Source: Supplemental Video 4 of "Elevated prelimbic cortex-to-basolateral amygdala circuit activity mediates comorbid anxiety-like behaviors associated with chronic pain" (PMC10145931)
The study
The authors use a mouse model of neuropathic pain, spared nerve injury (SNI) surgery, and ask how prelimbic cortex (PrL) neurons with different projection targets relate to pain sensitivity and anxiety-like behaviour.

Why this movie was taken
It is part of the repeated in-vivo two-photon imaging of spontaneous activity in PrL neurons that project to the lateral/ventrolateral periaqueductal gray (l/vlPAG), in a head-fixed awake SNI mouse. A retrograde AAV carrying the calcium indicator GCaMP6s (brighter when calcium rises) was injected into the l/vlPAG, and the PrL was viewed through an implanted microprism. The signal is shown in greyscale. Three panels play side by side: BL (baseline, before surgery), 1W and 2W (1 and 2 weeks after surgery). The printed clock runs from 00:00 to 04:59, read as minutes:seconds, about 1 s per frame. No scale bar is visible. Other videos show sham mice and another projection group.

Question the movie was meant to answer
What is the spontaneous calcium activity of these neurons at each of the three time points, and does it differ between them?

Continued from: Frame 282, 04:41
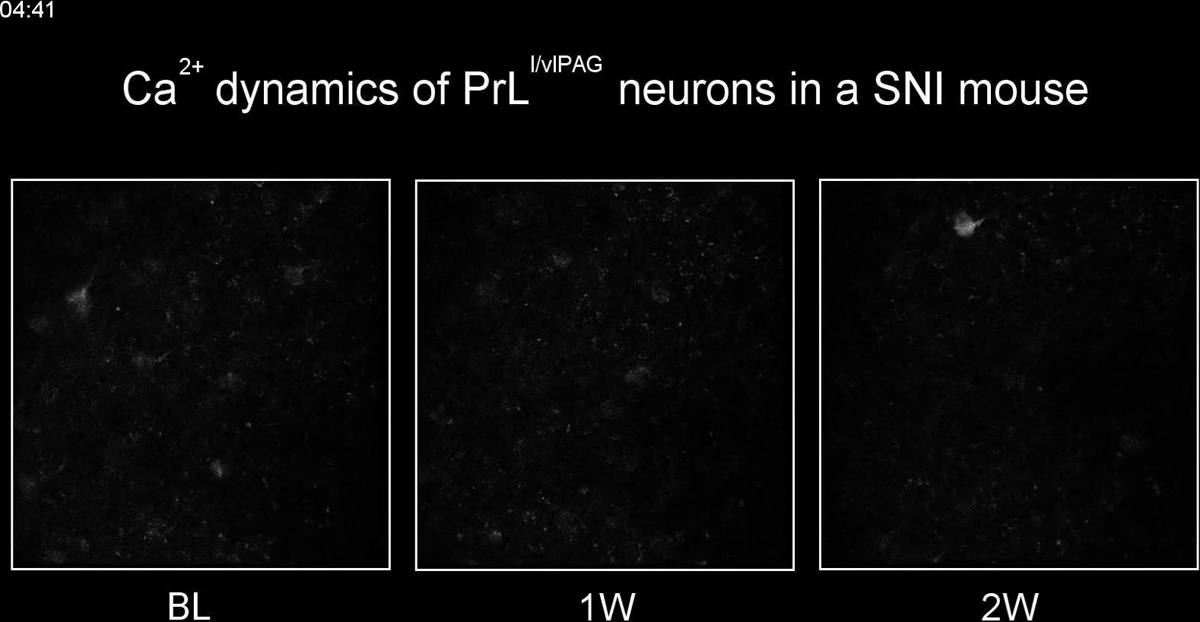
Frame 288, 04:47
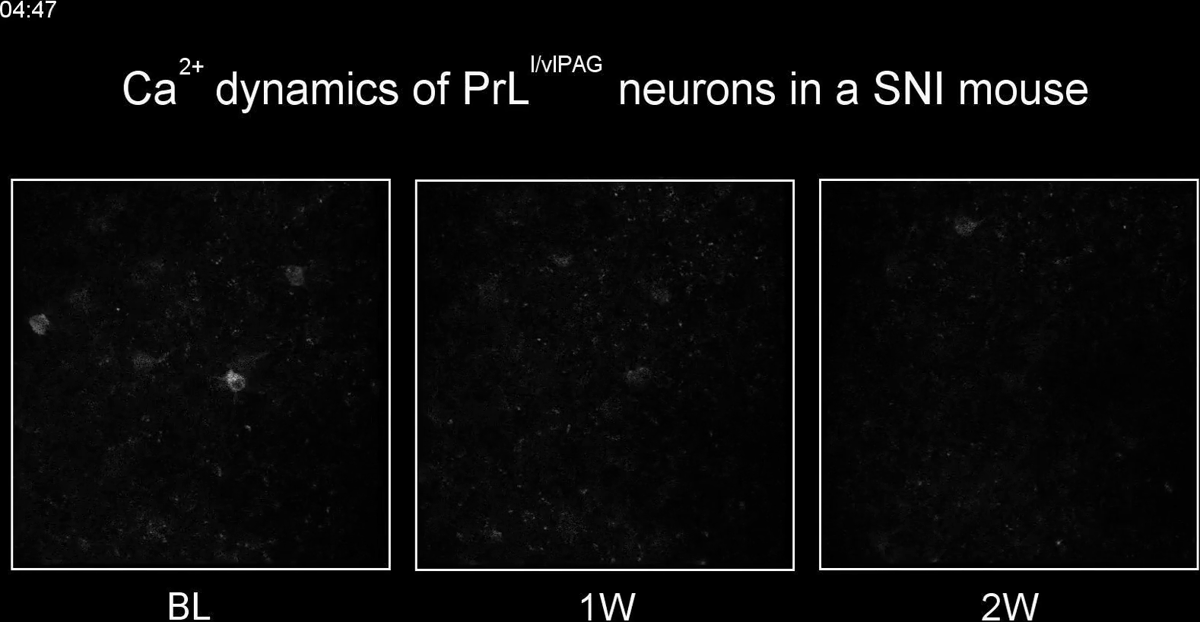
The baseline far-left neuron fires strongly while the tissue keeps shifting. Its soma climbs from 04:42, stays very bright from 04:43 to 04:46 and is still raised at 04:47, longer than one short burst should last, so spiking probably repeats. The upper-right and left-of-centre cells are visible over the same seconds, but the landmark spots sit at only 50–75% of normal and change from second to second, as at the earlier appearances of these two. Their joint brightening is therefore not good evidence for a connected group. A lower-edge soma is bright only at 04:42 and an upper soma only at 04:43; firing or passage through focus could explain either.

At 04:47, as the landmarks mostly recover, the mid-field neuron flares around a dark nucleus with short processes lit. Its rise is far larger than the recovery of its neighbours, so it is probably a fresh spike burst.

The upper 2W neuron dips at 04:42, recovers by 04:43 and stays raised through 04:46 before fading, which suggests repeated bursts; smaller shifts in that field may add to the fluctuations. The 1W cells show no strong transient.

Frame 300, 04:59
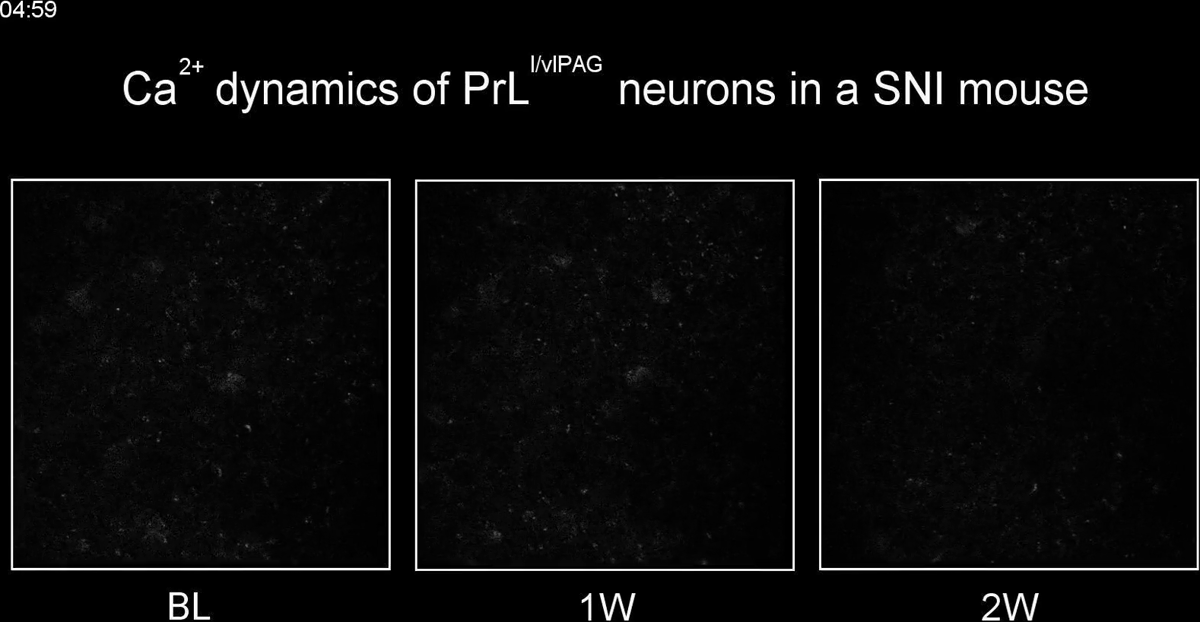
The pathway ends quiet as the baseline tissue returns to its usual depth. By 04:48 the landmark spots are back to normal and the upper-right and left-of-centre cells are lost, probably in part because they leave focus. The far-left soma and the mid-field neuron fade over two to three seconds, as expected for calcium clearance, and the mid-field cell then keeps only its resting glow. The upper-left soma stays weakly visible.

The upper 2W neuron rises slightly at 04:48 and is faint from 04:50. At 1W, the mid-field soma keeps its steady glow, with only weak rises elsewhere.

Over the five minutes, baseline shows the most active cells and events, 1W fewer and 2W fewest, with one upper neuron carrying most of the visible 2W activity. In other work, spared nerve injury lowers the excitation–inhibition ratio of amygdala input to prelimbic neurons projecting to the periaqueductal gray (PMC7325111), which would fit. But the baseline clusters partly reflect depth shifts, and the dimmer 2W view probably lies at a somewhat different depth, so one mouse cannot show that the pathway's firing rate fell.

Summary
Prelimbic neurons projecting to the l/vlPAG form a cortical output that, from other work, can suppress pain responses in uninjured rats (PMC7895525). When they spike, calcium enters soma and dendrites and GCaMP6s brightens, then fades as calcium is cleared. In all three sessions most transients were short and sparse, with occasional small groups firing within a second. At baseline many neurons took turns, with shared events at 00:22, 01:20, 01:45 and 04:24. The larger baseline clusters at 02:10, 02:19–02:28, 04:25–04:34 and 04:41–04:47 coincided with shifts of the imaged depth, when landmark spots lost up to 60% of their brightness and other cells came into view. At 1W several neurons were active in a mostly steady view after 00:45, including group events at 01:45, 01:49, 03:53 and 04:33, and strong mid-field bursts at 02:27 and 04:06. At 2W visible activity came largely from one upper neuron (01:04, 01:15, 01:50, 02:15, 02:27, 03:33, 03:55, 04:41), with weaker events in a second neuron and a low-right soma. All sessions ended quiet.

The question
Partly answered. Counting transients with one brightness criterion, using only seconds after 00:46 when the depth was stable, gives about 34, 21 and 13 events per minute across the field at BL, 1W and 2W, from 16, 12 and 5 detected cells. Scaling the criterion to each session's noise keeps the order but shrinks the gap (about 38, 28 and 22 per minute). This is compatible with reduced pathway activity after SNI, and in other work injury lowers the excitation–inhibition ratio of amygdala input to these neurons (PMC7325111). It does not establish it. In the sham movie the same count also falls (about 97, 85 and 62 per minute), proportionally less, so fading signal or changing focus explains part of the decline. The 2W field appears to be the same tissue, displaced and probably at a somewhat different depth, so some cells may be out of focus rather than silent. Matched cells in many mice are needed.

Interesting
1. Some cells fired together repeatedly while the depth was steady. At baseline the right-edge cell followed the upper-left and lower cells (01:45, 04:24); at 1W the right-edge and below-mid-field cells appeared together at 03:40, 03:53 and 04:00, and the upper-right and far-left cells at 01:45 and 01:49. Their correlations (about 0.45–0.5) exceed time-shifted data, though many pairs were compared and the events are few; moderate confidence. Pupil and movement recording would test whether arousal drives them.

2. The baseline upper-right and left-of-centre cells kept appearing together, but mainly when the tissue moved to a similar displaced depth (02:20 and 04:28). Refocusing explains much of this, with good confidence, though firing at 02:08–02:09 and 04:24 preceded or accompanied the shifts, so movement may both recruit neurons and displace the brain. A calcium-insensitive reference fluorophore would separate these.

3. The upper 2W neuron alternated between near silence and bursts. Its largest rise, with dendrites at 03:33, coincided with a large depth shift, but bursts at 01:04 and 02:15 did not. I am confident of the bursting, not of its size at 03:33 or its cause. Stronger inhibition with occasional escape could explain it, as could normal variability; longer recordings of the matched cell, then local interneuron silencing, would test this.

